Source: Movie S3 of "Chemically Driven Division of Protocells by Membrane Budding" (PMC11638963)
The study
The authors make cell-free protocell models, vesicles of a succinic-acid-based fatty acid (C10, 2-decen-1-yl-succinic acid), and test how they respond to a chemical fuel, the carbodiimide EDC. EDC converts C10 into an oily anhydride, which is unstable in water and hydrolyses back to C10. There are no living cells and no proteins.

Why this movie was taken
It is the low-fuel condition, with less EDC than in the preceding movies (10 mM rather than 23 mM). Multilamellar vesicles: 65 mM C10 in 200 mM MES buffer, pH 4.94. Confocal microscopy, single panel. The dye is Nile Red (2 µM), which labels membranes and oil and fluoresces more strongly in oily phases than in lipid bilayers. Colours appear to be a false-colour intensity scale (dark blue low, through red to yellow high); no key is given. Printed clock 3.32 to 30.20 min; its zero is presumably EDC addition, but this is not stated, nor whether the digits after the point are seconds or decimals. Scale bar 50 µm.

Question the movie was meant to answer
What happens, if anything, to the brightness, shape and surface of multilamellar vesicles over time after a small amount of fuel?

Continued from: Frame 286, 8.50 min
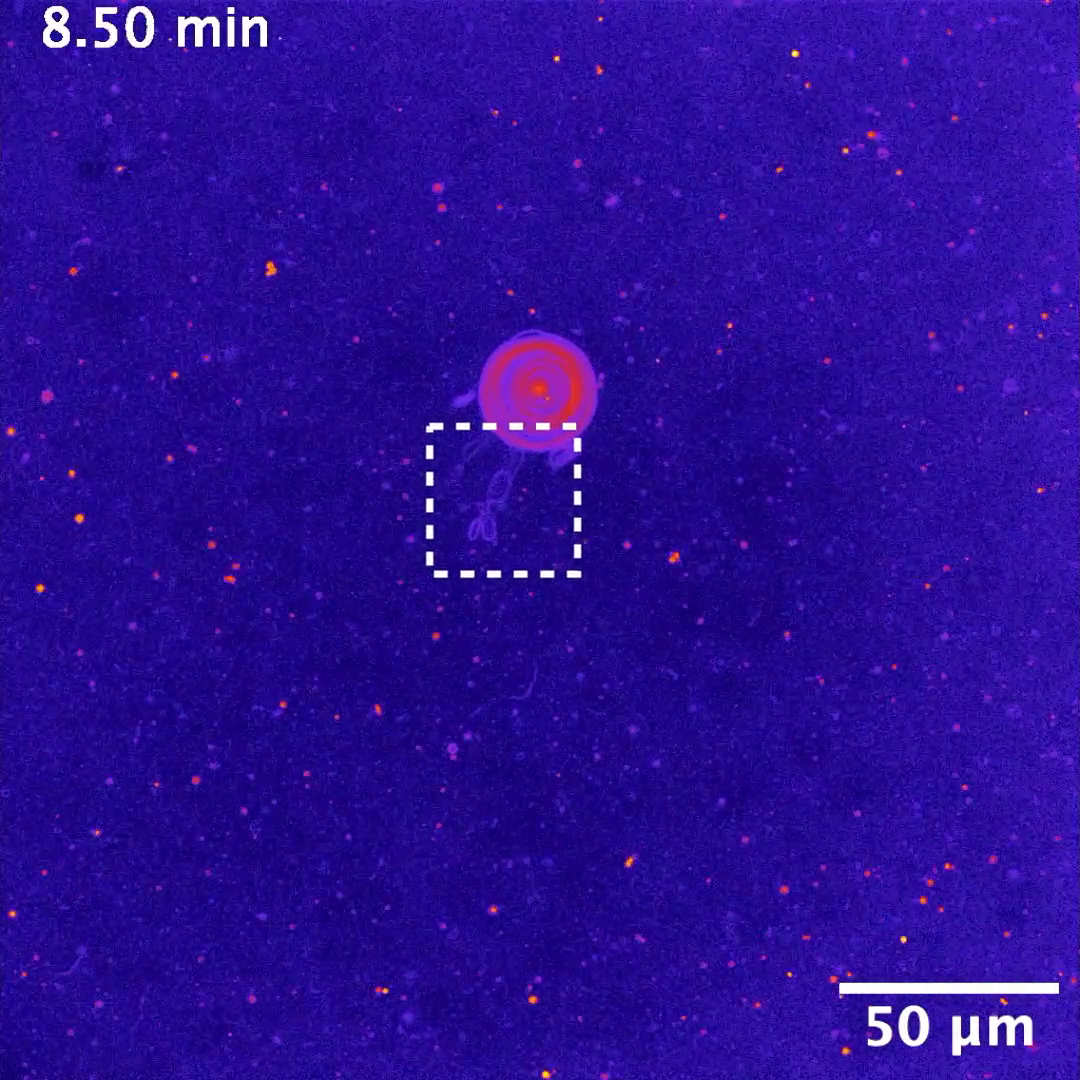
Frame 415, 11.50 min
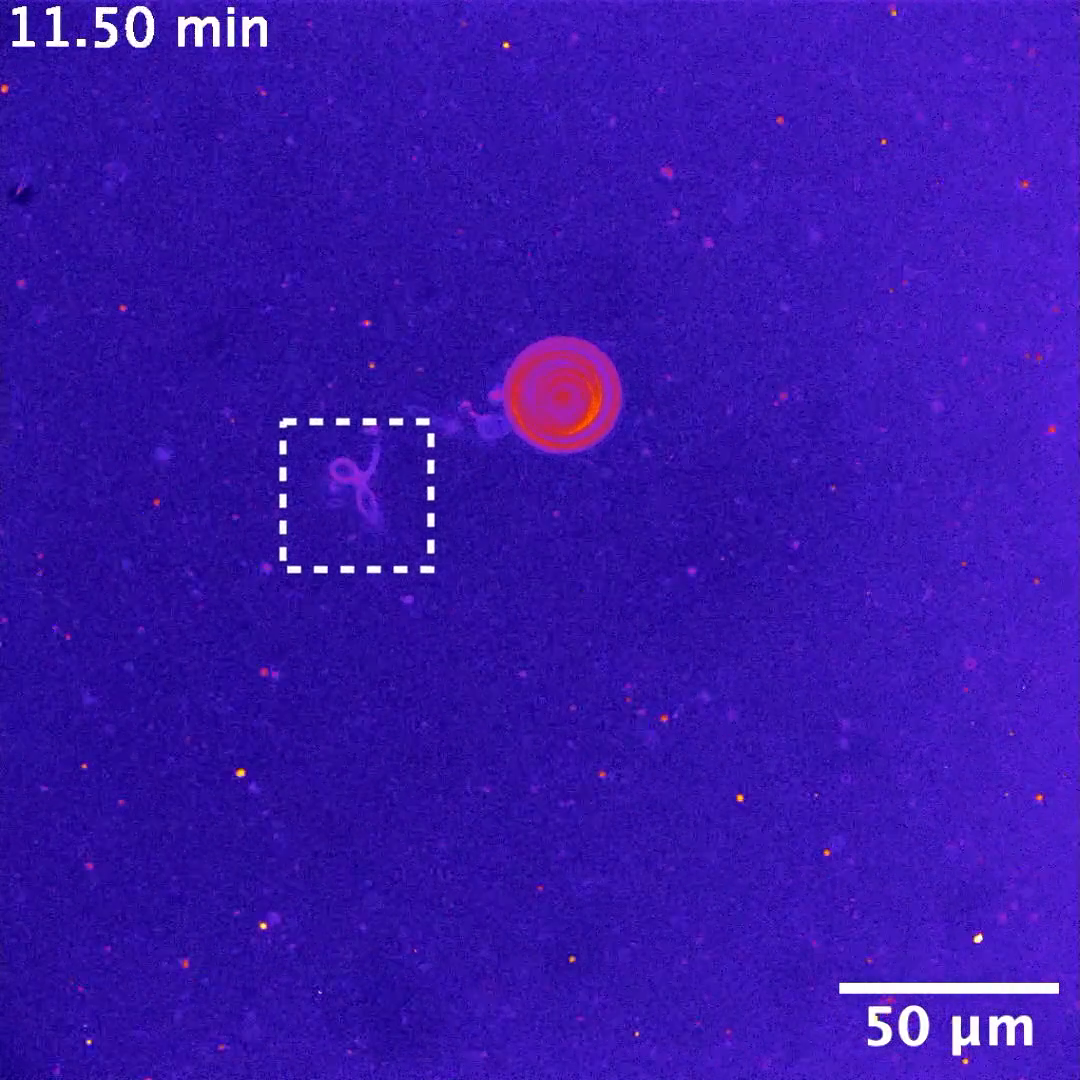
The large vesicle keeps extending membrane into the medium: the reach beyond its surface roughly doubles, from about 20 to 40 µm in three minutes, while the body stays 27–28 µm wide. That is more than refocusing a coiled strand easily explains, though unfolding by flow may contribute. The outer part is now a looped tubule with several lobes and a stronger Nile Red signal, probably several bilayers or a doubled fold, although the whole field has brightened meanwhile. From about 10.2 min a thin strand joins it to compartments at the vesicle's surface. The strand is continuous at 11.16 min, breaks up over the next 20 s and is barely seen at 11.50 min, so release may be under way.

The compartments and tether shift together around the vesicle, suggesting rotation or an attachment sliding through fluid bilayer. The compact core is strong for most of the interval, but drops out with nearly all the outgrowth for one moment near 10.46 min, and again at 11.50 min. Such brief losses point to small changes in section height.

Faint specks become about half as common, while the most intense particles do not. Loss of oil droplets by hydrolysis is therefore not shown; lower contrast against a brighter medium could hide faint specks.

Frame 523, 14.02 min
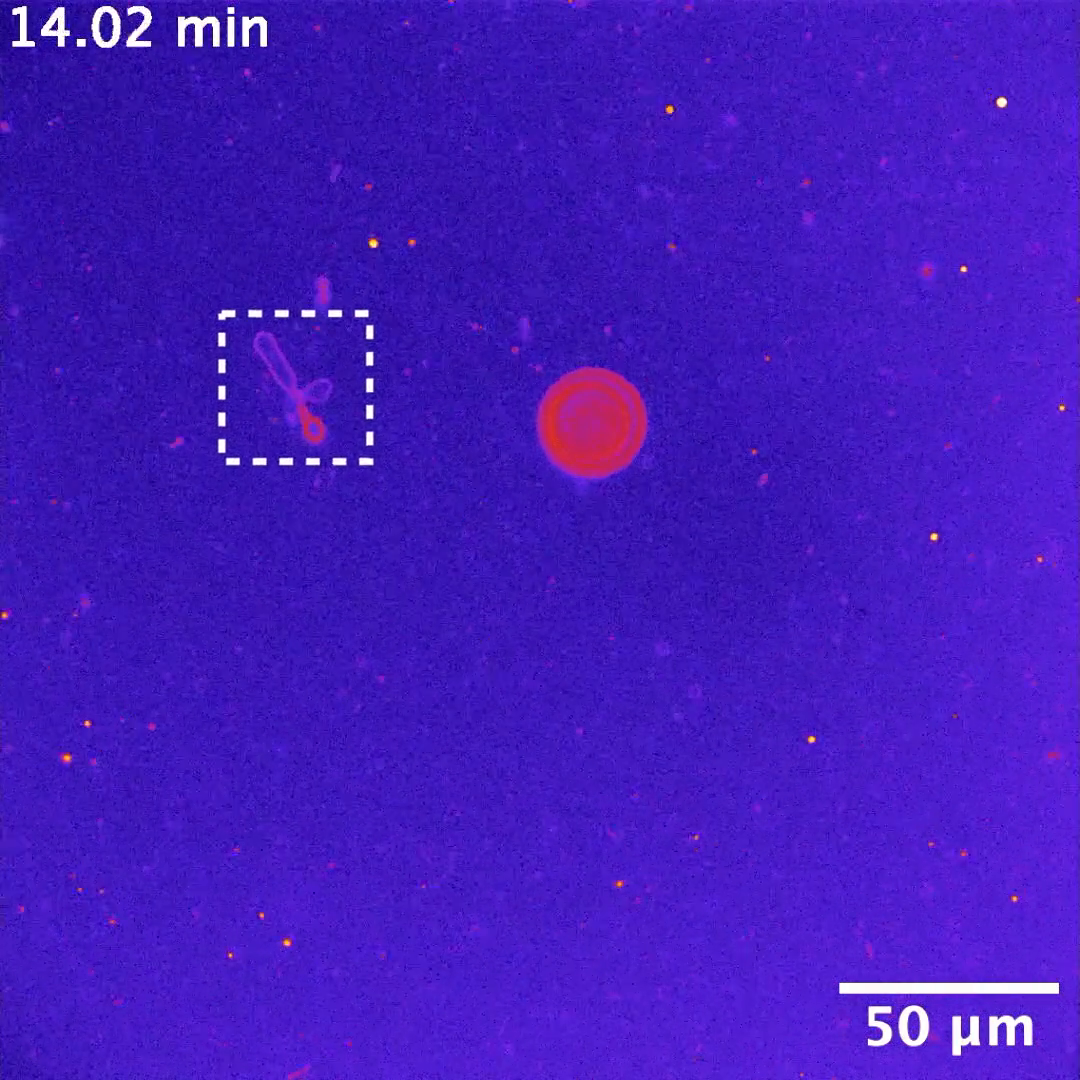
The outer membrane assembly has probably been released. The distance between its centre and the vesicle's grows from about 52 to 68 µm, and no strand crosses the gap even at 12.6–12.8 min, when the compact core is back in view and the section should be near the height that showed the link at 11.16 min. A thin strand still leaves the assembly until about 13 min, but it runs toward a small dense vesicle drifting with it rather than toward the body. A tether out of the section is not excluded. Long loops stay beside the body, so its surface keeps slack membrane.

At about 13.0 min the section drops well below the equator: the body's profile narrows to about 22 µm for a few seconds. It exposes a straight, Nile Red-rich tubule about 17 µm long on another flank, with smaller loops beside it, all hidden again within 5 s. The underside thus carries its own outgrowth, thicker-walled than the loops first seen.

The same dip reveals three hollow lobes in the assembly meeting at one point, one with a strong wall suggesting several stacked bilayers. They show again at 14.02 min, so they are lasting structure rather than new growth or oil. The shells look more even, but the shifting section prevents reading this as clearance.

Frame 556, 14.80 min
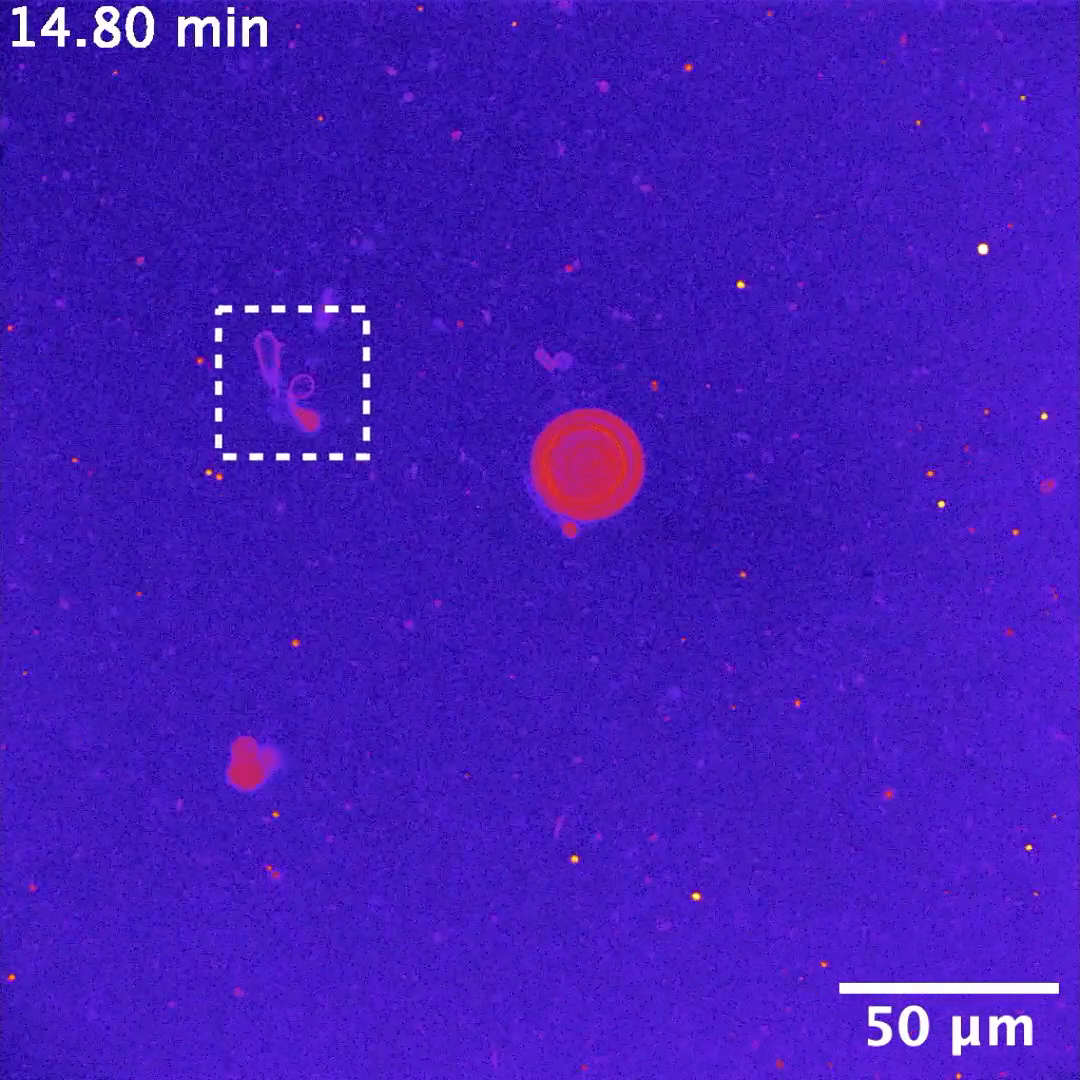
The detached-looking membrane assembly has stopped receding. Its centre stays about 68–70 µm from the vesicle while both drift the same way and partly back again, which fits either a shared flow or a long tether outside the section. The assembly keeps its three lobes, so its membranes resist breaking up on this timescale. The Nile Red-rich lobe alternates between hollow and filled, as expected if the section cuts its lumen and then its wall. It now persists while the body is about 26 µm wide, weakening my earlier link between its appearance and a narrower body profile.

A protrusion strengthens on the vesicle's surface facing away from the small loose fragment beside it, ending as a compact knob about 4 µm wide. It may be a multilamellar bud, but a protrusion coming into focus would look similar. Elsewhere, a small dense vesicle comes into view and becomes lobed, perhaps by budding, or as a cluster turning through the section. The large vesicle's shells stay stacked, with no clear Nile Red trend.

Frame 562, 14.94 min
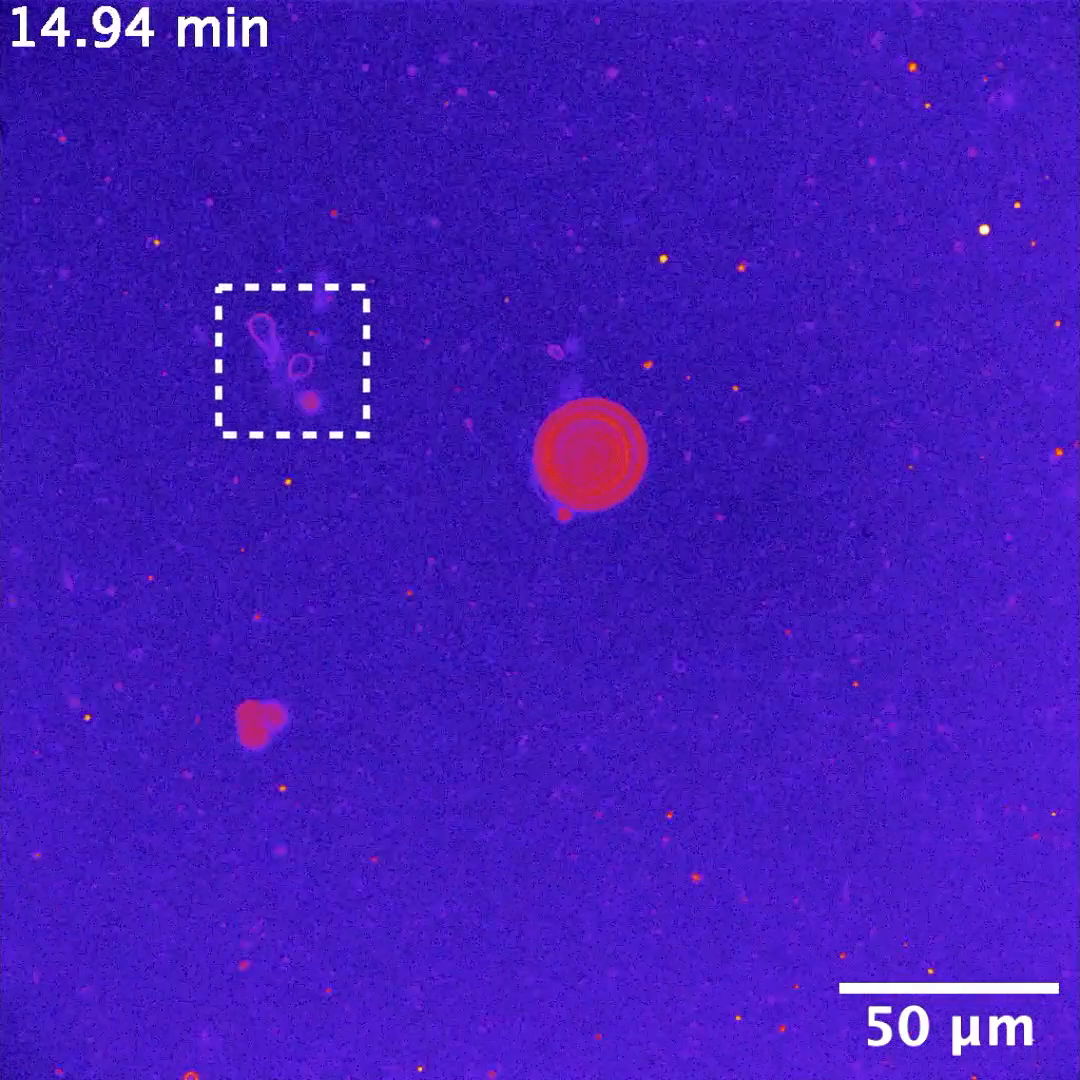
The vesicle and its membrane outgrowths keep their organisation over these 8 s, and most of the apparent change comes from the optical section moving in height and back. At 14.86 min the section passes through the compact core, still by far the most Nile Red-rich part of the vesicle, so this inclusion has not been cleared. The surface knob and almost all of the remote assembly vanish together, and a hollow loop appears against the body beside the small fragment. By 14.94 min the core and most of that loop are gone, while the knob and assembly are back. The outgrowths thus lie at different heights, and a tether between levels could easily be missed. I should correct my last note: the knob's strengthening is better explained by focus than by budding.

The remote lobes drift with the vesicle, and the Nile Red-rich one now appears as a separate spot, though its connection may simply be out of section. The dense neighbour shows two, then three lobes, which suits a vesicle cluster more than rapid division.

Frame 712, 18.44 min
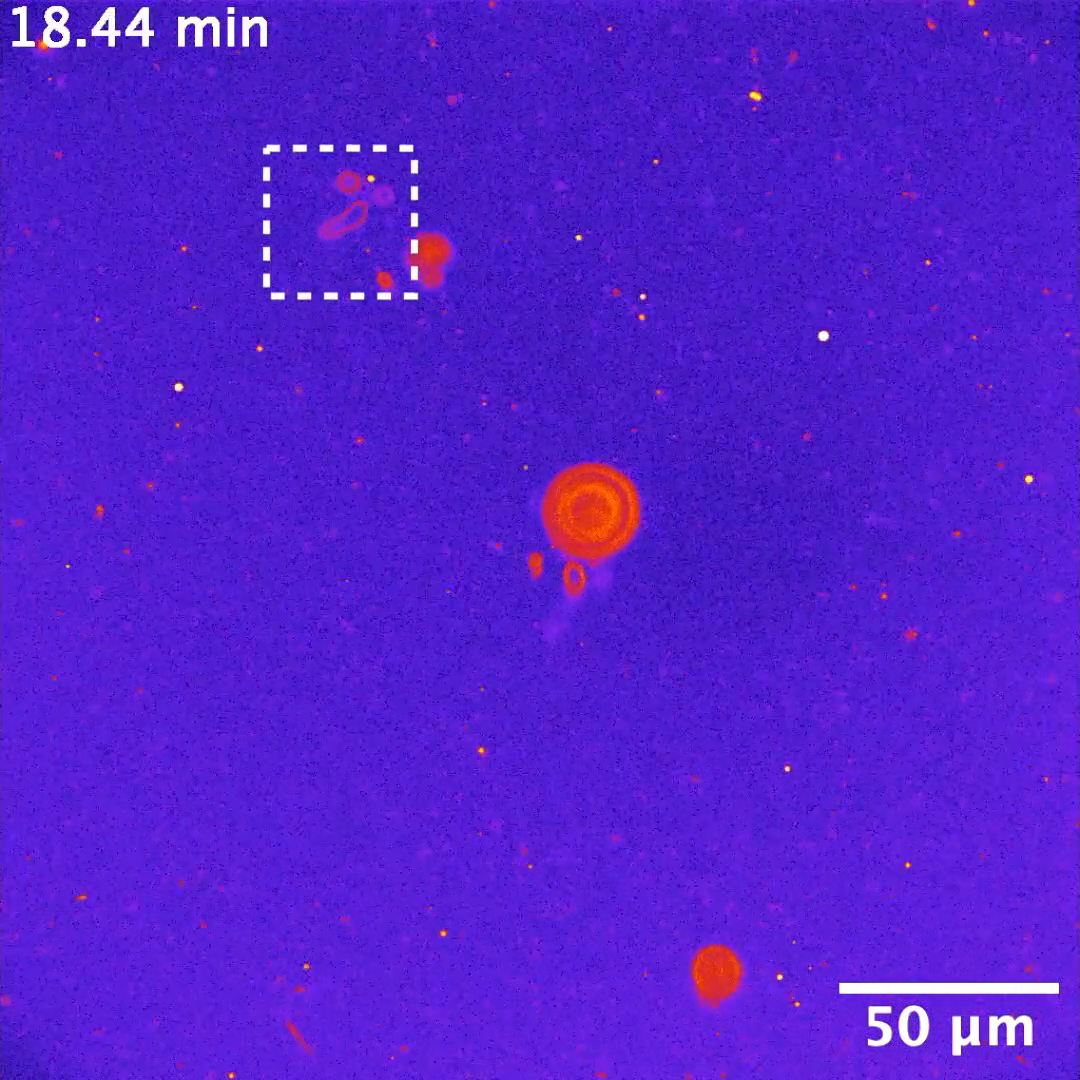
The vesicle's second outgrowth is a chain of hollow compartments hanging beneath it, and part of that chain appears to come free. As the surface knob opens into a hollow loop by 16.3 min, the body's profile shrinks from about 26 to 23 µm, so the section is sinking and much of the apparent lengthening is membrane coming into view. The clearest look is at 17.3 min, when the profile dips to 18–19 µm for a few seconds: a small ring at the surface leads to a lobed loop, then through a narrow waist to an elongated compartment, over 20 µm in all. Such a waist is where a tubule would pinch. Afterwards the near ring shows alone with a faint tail pointing out of the section. Swings this quick fit an off-centre section, not loss of outer shells.

The strong walls suggest several bilayers, or some retained anhydride. Shells have brightened by about a quarter since 15 min, but the medium rises by a similar proportion, so renewed oil formation is doubtful.

The released assembly recedes again, from about 70 to 89 µm, with its lobes seen in varying arrangements. The dense neighbour drifts past the large vesicle toward the assembly, alternating between round and two-lobed, which suits a turning cluster.

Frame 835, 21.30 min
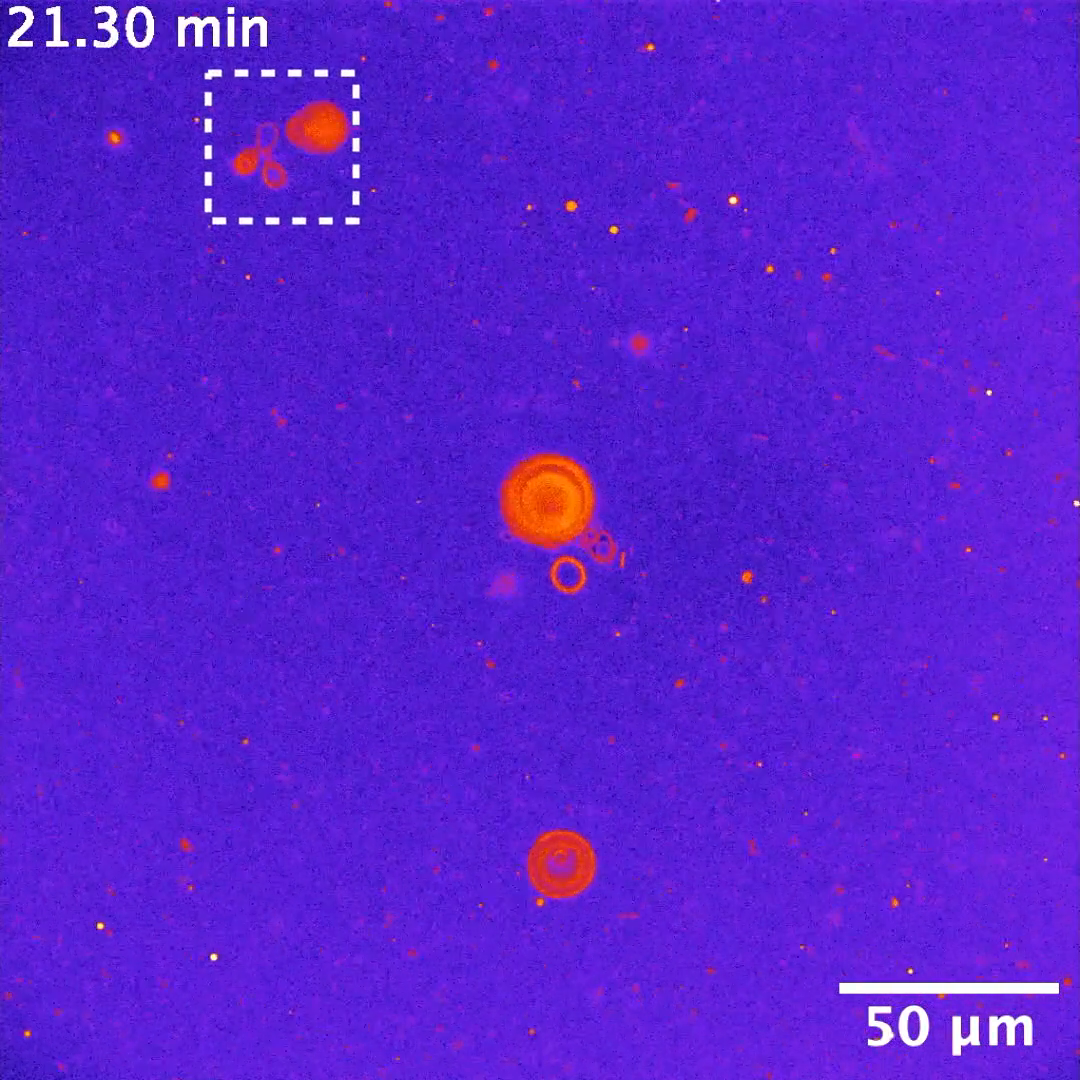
The outgrown tubule separates in the section and rounds up into a water-filled compartment. At 18.6 min, when a low section shows its whole length, it is about 20 µm long, lies beside the double loop still attached to the body, and no longer shows the narrow waist that had joined them. It then shortens steadily: about 14 by 6 µm at 19.7 min, 9 by 7 µm at 20.5 min, and nearly round at 8–9 µm by 21.24 min, when the section is as low as at 18.6 min. Its width grows as its length falls, which a change of tilt or height alone would not give. For a prolate shape these sizes enclose a similar volume, so bending energy and loss of surplus area could drive the rounding. It looks like a daughter vesicle, though pinching was not caught and a neck outside the section remains possible.

The double loop persists on the flank. The remote lobes appear as a chain of beads, then meet again at one point and touch the dense neighbour without visible fusion.

The body's profile drops to about 19 µm at 21.24 min and recovers within 5 s, so its narrow width reflects an off-centre section. Shells and medium both level off after about 20 min. The lower vesicle widens and reveals a lumen, probably as the section nears its equator.

